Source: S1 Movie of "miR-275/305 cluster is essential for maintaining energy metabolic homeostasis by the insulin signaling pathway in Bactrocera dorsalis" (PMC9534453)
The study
The authors work with adult Bactrocera dorsalis, mainly females. They use CRISPR/Cas9 to mutate miR-275 or miR-305, two neighbouring microRNAs, and test what these do in energy metabolism, in the response to dietary yeast, and in behaviour and fitness.

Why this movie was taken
It belongs to the behavioural tests, the "negative flip" assay, which looks at how a fly behaves when its tergum (back) faces the ground. Companion movies show a miR-305 mutant and a wild-type fly. This one shows a miR-275 mutant; most experiments used heterozygotes, but the caption does not give the zygosity. Assay flies were 4-6 days old, of generation G4, recorded by video camera in a chamber with a transparent lid. It is a single ordinary colour view with no fluorescent marker; colours are natural. No clock or scale bar is printed, and frame interval and magnification are not stated.

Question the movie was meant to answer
What does a miR-275 mutant fly do when lying with its back to the ground, and does it turn over during the recording?

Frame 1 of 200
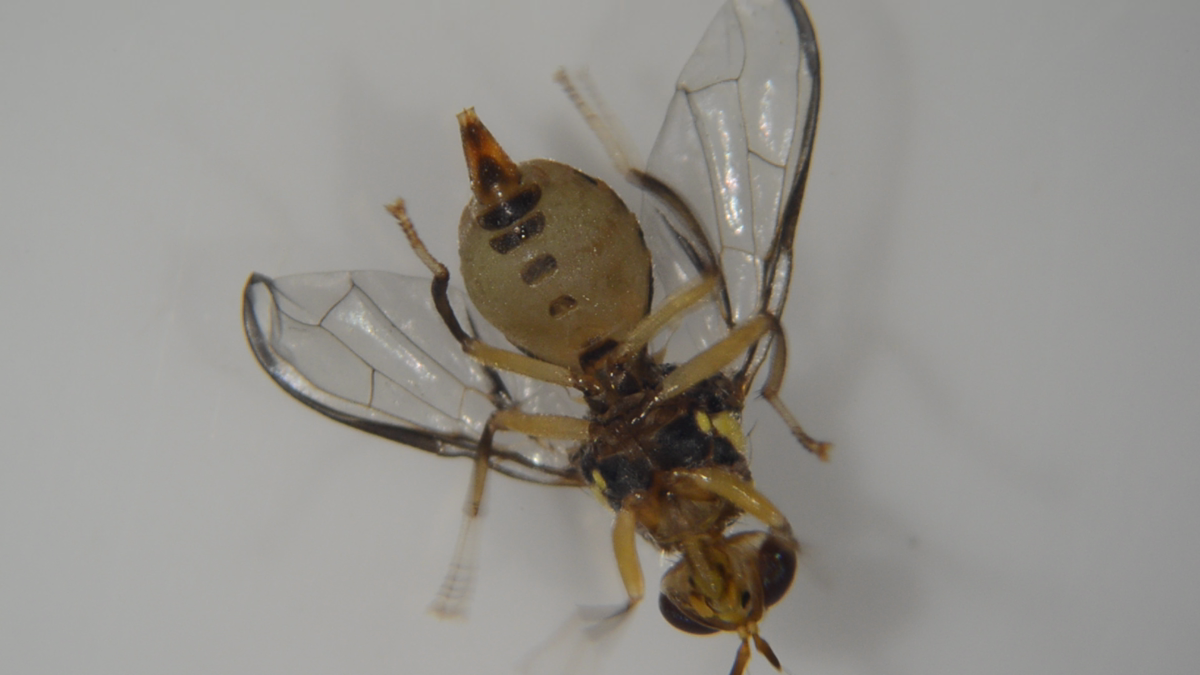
The animal is an adult female oriental fruit fly, identified by the tapered oviscape at the tip of her abdomen, carrying a miR-275 mutation. She lies on her back, exposing her leg bases and abdominal sternites. A fly normally rights itself: in other insects, lost foot contact, together with leg and body proprioception, engages thoracic motor circuits that swing the legs to find a grip, and some insects, such as the discoid cockroach, also push open wings against the ground while flailing the legs (PMC8315797). The assay asks whether this mutant can complete that sequence, which needs sensory detection, coordination, muscle force and energy supply.

She is alive and already moving her legs. The tarsi of a foreleg, a middle leg and a hind leg are smeared by motion while their femora stay sharp, so the distal segments are sweeping through air. Other legs are held still and bent, and no foot clearly grips a surface. Both wings are spread to the sides, and their sharp outlines show they are not beating now; they may prop her as much as help her roll.

Her abdomen is broad and rounded, with pale membrane around small, separated sternites. Yolk builds up in the ovaries of females four to six days old (PMC3646606), so ovaries could fill it, as could gut contents, fluid or fat, and its bulk might hinder turning. One frame cannot show that it is abnormally full or tie anything to miR-275.

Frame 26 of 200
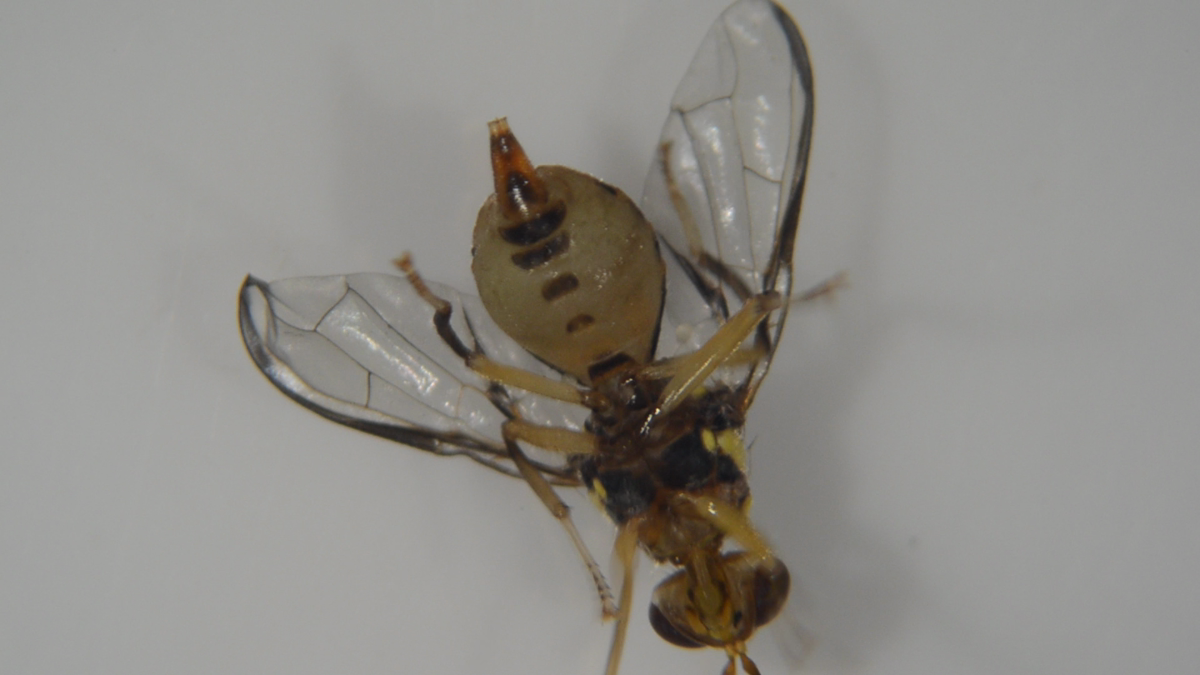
The mutant keeps trying to right herself but has not turned over: her sternites and leg bases still face up. Her legs work actively, so she is not paralysed. The forelegs repeatedly fold and reach out. The right middle leg swings its tibia from pointing headward to pointing out sideways, while the left middle leg draws in beside its foreleg.

The clearest change of posture comes partway through, when the right hind leg, until then stretched back beside the abdomen, shifts over the wing and its femur drops deeper beneath the middle femur. She may be feeling for the floor or pushing on the wing. As this happens her abdomen swings slightly toward that side, without rolling the thorax, and her trunk begins to tremble: glints on the sternites, steady points at first, become short zigzags. By the end she has also crept slightly headward. The hind leg therefore is probably working against resistance, loading the trunk instead of sweeping freely.

Both wings stay spread and nearly fixed, which favours their acting as props that resist rolling. Motor drive is therefore present; what seems missing is firm grip or a coordinated push, though weak force or abdominal bulk could also explain the failure so far.

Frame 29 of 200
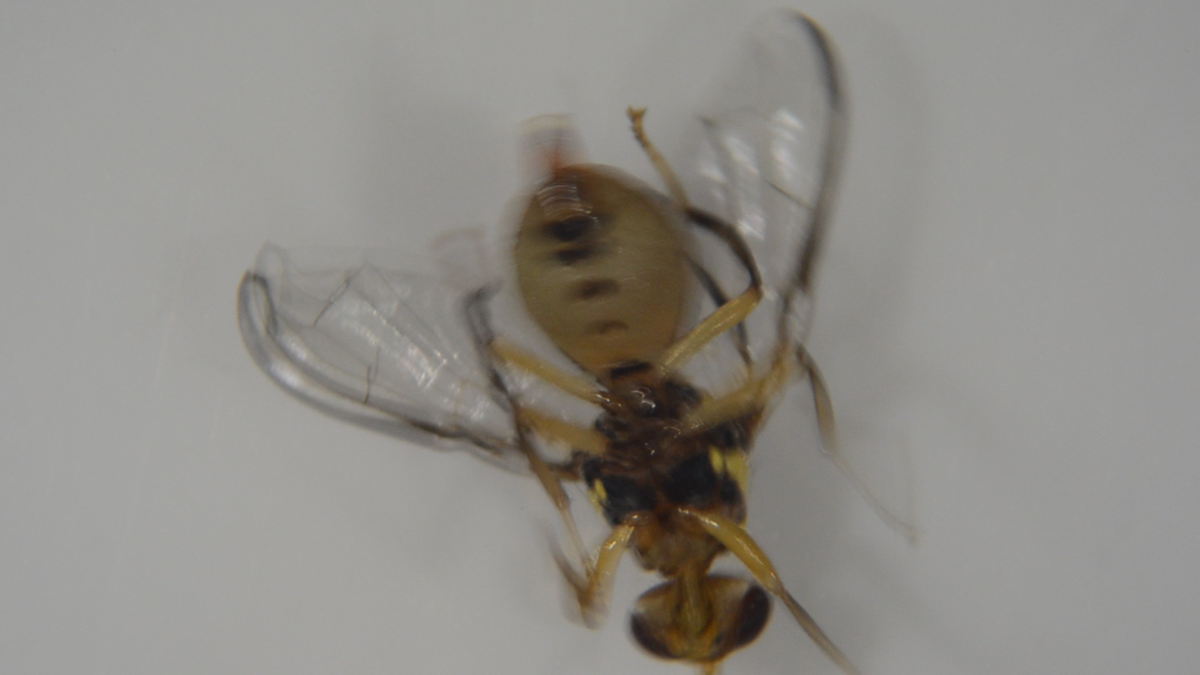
The mutant now makes a faster, whole-body effort, but it turns her around on her back instead of over. It opens with a wind-up: her trunk shifts headward and her abdomen tips a little to her left while her legs barely change. Then her abdomen swings toward her right, tip leading, by about 10 degrees, while her head shifts left. Her sternites and leg bases still face up, so she yaws without rolling.

The right middle leg sweeps off the hind femur as the swing begins, reaching out and headward; the hind leg, now uncovered, stays bent beside the abdomen. On the left, the foreleg folds back to meet the middle foot and the hind leg draws in. The right wing shifts with the abdomen, and the left wing follows last. The wings are thus less fixed than I suggested, though the body may simply be carrying them.

Abdominal and leg muscles can clearly generate a vigorous movement. The middle-leg release may let go of a push that had been building, but without a firm foothold its force probably spins her against the floor; poorly coordinated pushing is another possibility.

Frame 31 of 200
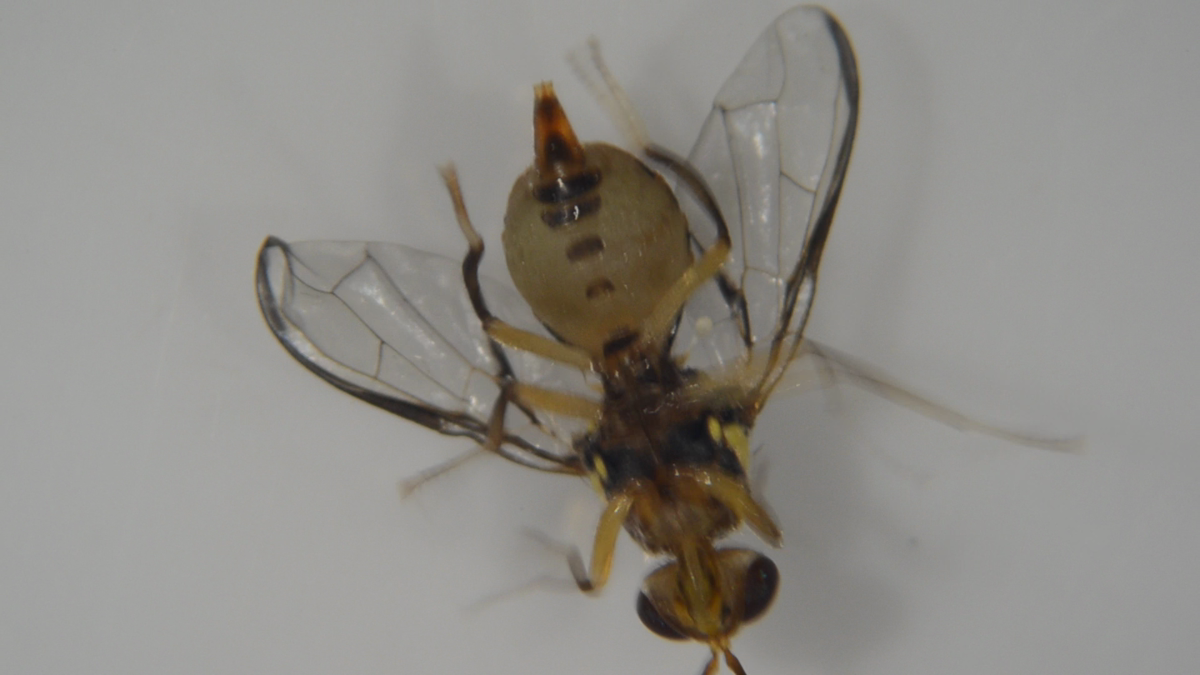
The mutant's spinning effort ends as her whole body springs back tailward, and she is still on her back. Her head and thorax smear along the body axis, while her abdomen stops swinging to her right and rocks slightly back. The slide, about 4% of her head-to-oviscape length, returns her close to where she lay before she pushed headward. That favours elastic spring-back, probably from wings dragged or flexed at their hinges, over a new push or a nudge to the chamber. Her sternites and leg bases then sharpen, still facing up, so this burst produces no lasting roll, though most of the turn is kept.

Her legs break out of their clustered posture. The right foreleg folds in from beyond the head as the right middle leg straightens far out to the side. On the left, the middle foot leaves the foreleg and sweeps outward, and the hind leg unfolds tailward beside the abdomen. The smeared tarsi suggest that several feet still find no hold.

Both wings shift a little with the body but stay spread, with no sign of beating. She retains active joint control, but no effective righting torque appears.

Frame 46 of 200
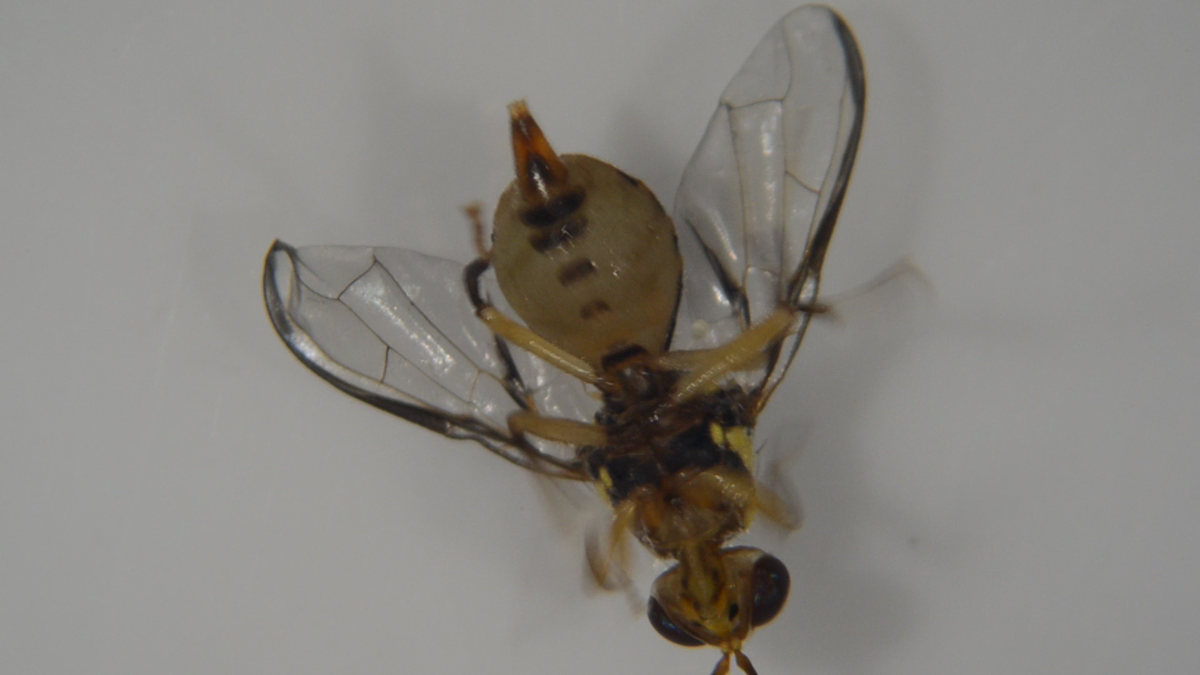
The mutant goes from a spell of reaching to a small whole-body shift, and again she yaws without rolling. For most of the interval her thorax and abdomen barely move while her legs do different jobs. The forelegs reach past her head, then fold back and keep sweeping. The right middle leg draws in from full stretch and holds a bent pose with its foot out to the side. Nothing follows that foot, so it probably has no useful grip.

The change comes late. The right hind leg leaves the side of her abdomen and its femur swings headward against the middle femur, while that leg's distal segments sweep again. At once her trunk trembles, drawing the sternite glints into zigzags as it did when this leg last made the move, and her abdomen shifts left by about 2 degrees toward the tucked left hind leg. The hind-leg swing thus seems to load the trunk, perhaps by pushing on the wing.

Her sternites still face up and her wings stay spread without visible beating. She retains motor drive on both sides; poor foothold or a poorly coordinated push remain likelier than paralysis.

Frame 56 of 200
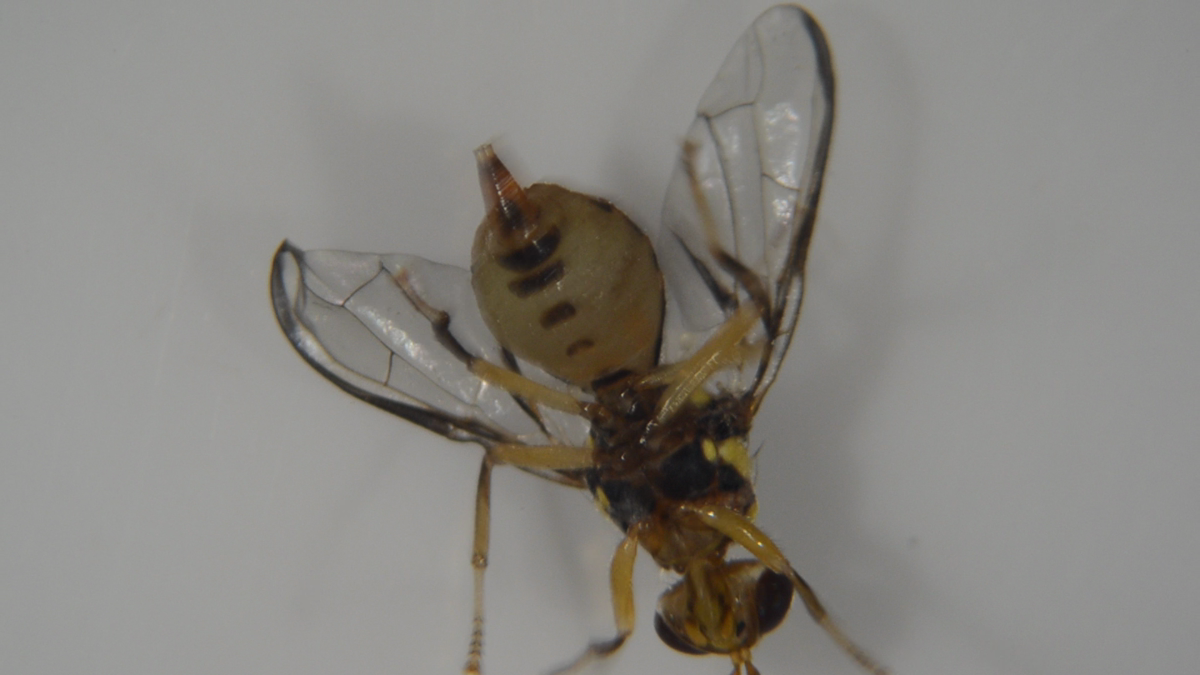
The mutant moves from scattered leg sweeps to a headward reach, and her body slowly winds up again while she remains on her back. First the left middle leg leaves its drawn-in pose and swings its tibia outward, then toward the head, and holds there. The right hind leg lifts clear of the middle femur, throws its foot tailward over the wing, and drops back beneath that femur. The right middle leg then withdraws its sideways foot as the right foreleg stretches past her eye.

Her trunk turns gradually to her left by about 4 degrees and, in the second half, creeps headward by about 3% of her head-to-oviscape length, still trembling. This is the position from which her earlier swing started, so she is probably loading another push. More of the right side of her thorax shows than at the start of this spell, but no more than at frame 1, so any leftward tilt is slight.

Her forelegs and left middle leg are probably searching for an anchor, and may be pulling on the floor, but contact cannot be confirmed. Her wings stay spread without beating. Joints on both sides still work, which again favours weak purchase or poor coordination over paralysis.

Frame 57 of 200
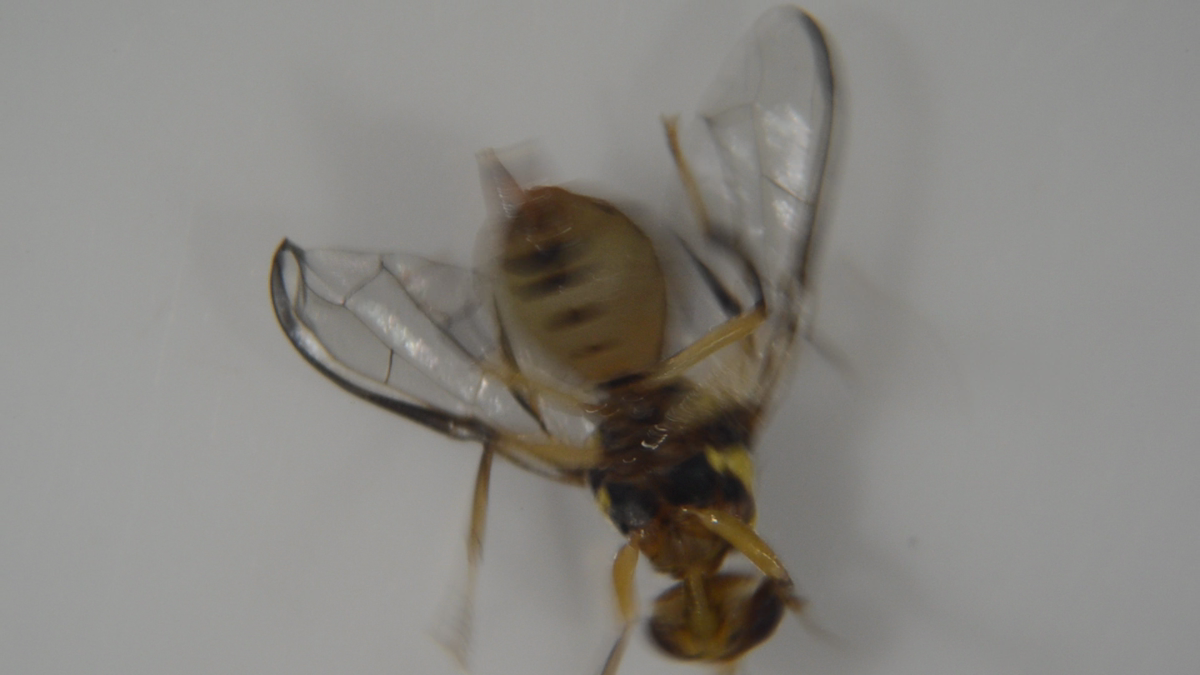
The mutant follows her headward reach with an abrupt whole-body jerk, caught here in mid-motion, and it again looks more like turning on her back than rolling over. Within one frame step her abdomen starts swinging toward her right, its tip and sternites smearing sideways, while her head shifts slightly left.

The right middle femur, until now lying against the hind femur, blurs as it sweeps headward, leaving the hind femur sharp and alone. The left hind leg and the left middle foot also blur, and the right foreleg pulls back from its reach. Because legs and abdomen move together, this is probably a burst of thoracic motor output recruiting both, although one frame cannot show which leads.

Her underside still faces up, and the slight leftward tilt I noted has not clearly grown. Her right wing base smears, but the left wing stays sharp, so there is no sign of both wings beating to lever her over. Strong effort without a firm foothold remains the likeliest reading.

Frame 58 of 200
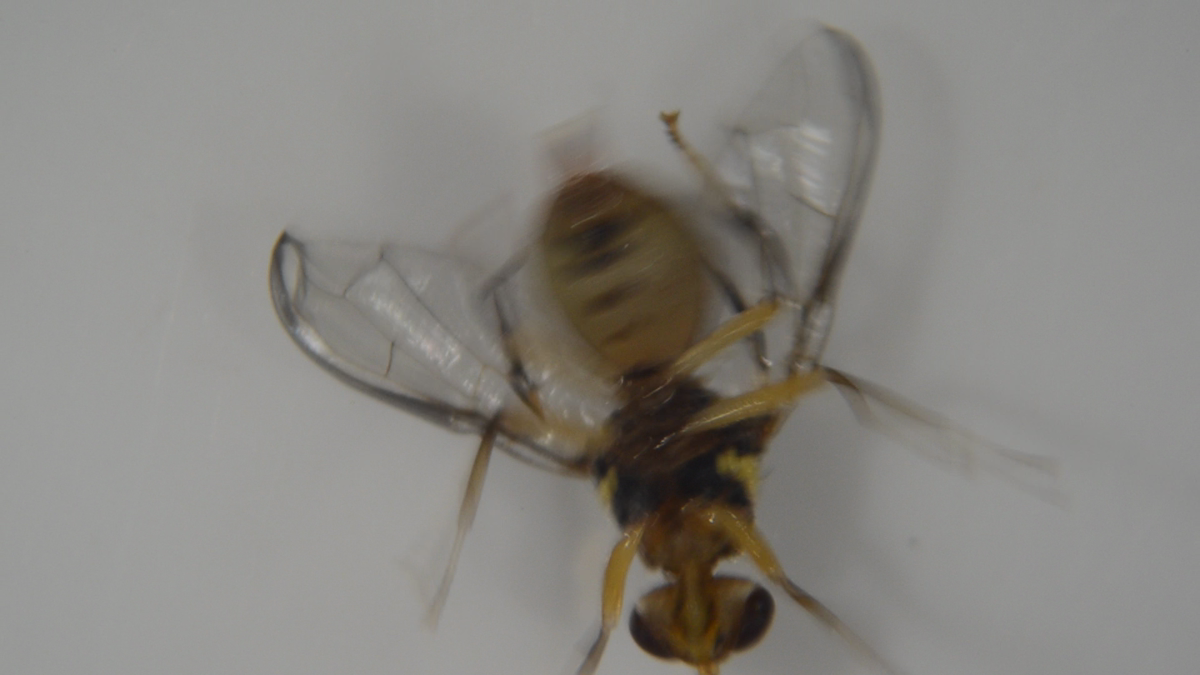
The mutant carries the jerk through to a fuller swing, and again turns on her back instead of rolling over. Her abdomen keeps swinging toward her right, its tip the most smeared part, while her head shifts slightly left. Her sternites and leg bases still face up, so the earlier hint of a leftward roll has not developed.

The right middle leg's fast sweep now ends with its femur held out from the thorax and its tibia and foot flung sideways, still smeared. The right foreleg also opens outward past the eye. That pattern fits a coordinated extension burst on her right side, though neither foot shows a grip.

The right hind foot behaves differently: it stays in place with its claws sharp while its knee and tibia move with the body. It may be briefly anchored, on floor or wing, but one step cannot prove contact. The left wing tip also barely moves as the right wing swings along, so it may be braced. Any such holds would resist or guide the turn, without yet producing a roll.

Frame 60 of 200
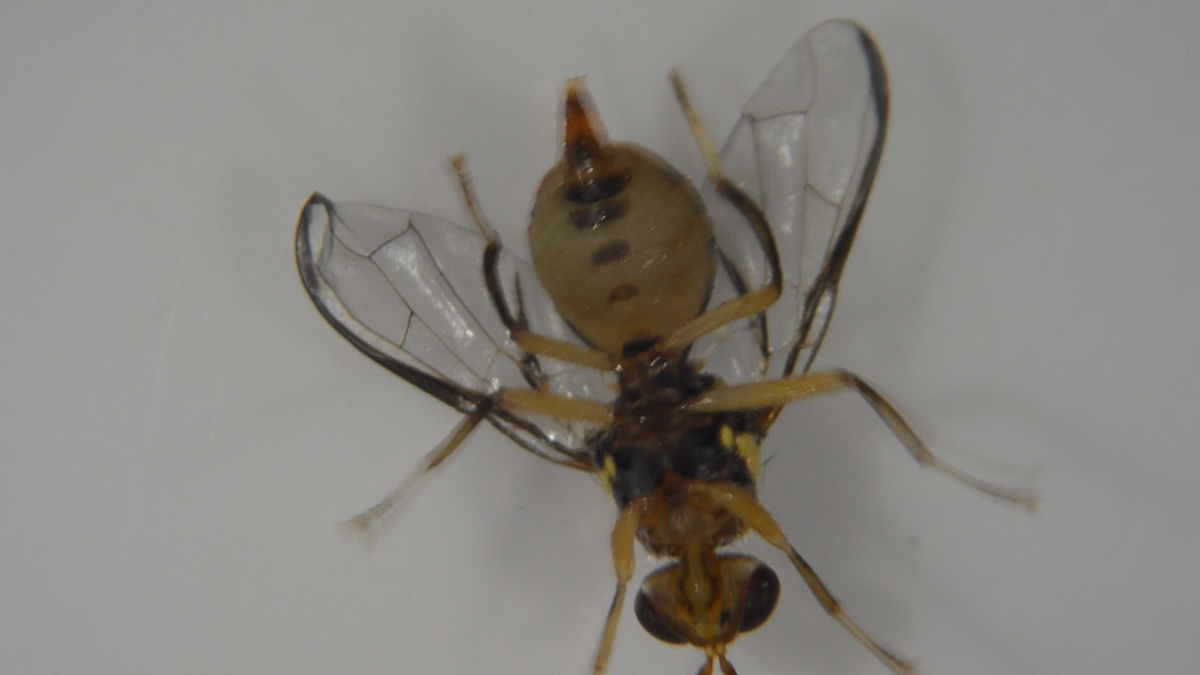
The mutant's burst runs out with her still on her back, ending much as her earlier one did: the turn gives way to a short tailward slide. Her abdomen first swings further toward her right, then rocks slightly back, while her head and thorax shift tailward. Sternites and leg bases sharpen facing up, so the effort again produced no roll. The recoil probably reflects the heavy abdomen's momentum and elastic tissue as much as muscle.

Her legs end opened outward on both sides. The left hind leg unfolds fast, its tibia smearing before its foot comes to rest tailward over the wing, while the left middle foot swings outward. The right middle leg slows at full reach.

The right hind foot and left wing tip, which I suggested might be anchored or braced, both shift with this slide, so any hold was brief at best. Repeated bursts show preserved motor drive; lack of firm purchase remains likely, though uncoordinated or weak pushing is not excluded.

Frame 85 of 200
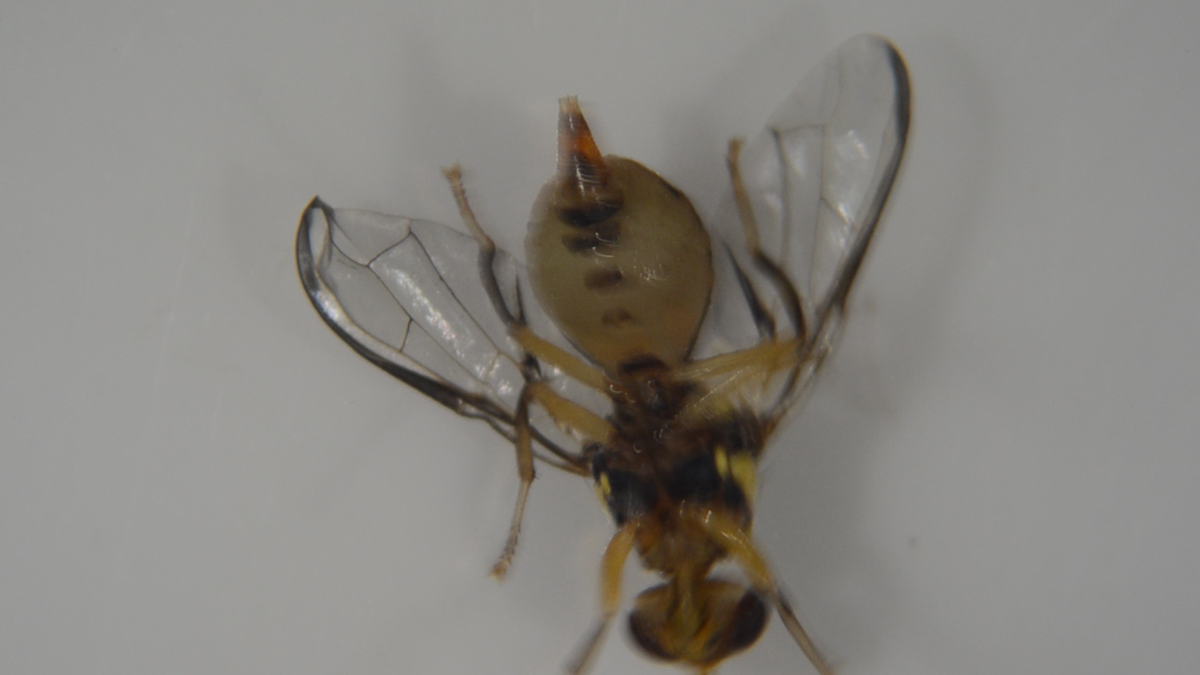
The mutant goes through another quiet spell of searching, then launches another whole-body burst, and she is still on her back. For most of the interval her trunk hardly moves while her legs reset. The right middle leg folds in from full reach, then flicks its foot sideways. The left middle leg swings its foot headward and draws in, and the forelegs fold beside the head before reaching out again.

The build-up is on her right. The hind femur swings headward to meet the middle femur, its foot crosses over the wing, and that wing opens outward. Her trunk responds from the start: it begins to tremble and creep headward as the femur arrives, and goes on doing so while the wing opens. The hind leg is probably pushing the wing, and the wing pushing back on her body, though wing-hinge muscles could also open it.

Then her middle femur smears, as it did at the previous burst, and her body lurches headward with the head shifting left. This recurring sequence suggests a repeatable motor pattern rather than random flailing. Her underside still faces up, so the force shows as sliding, with no clear roll.

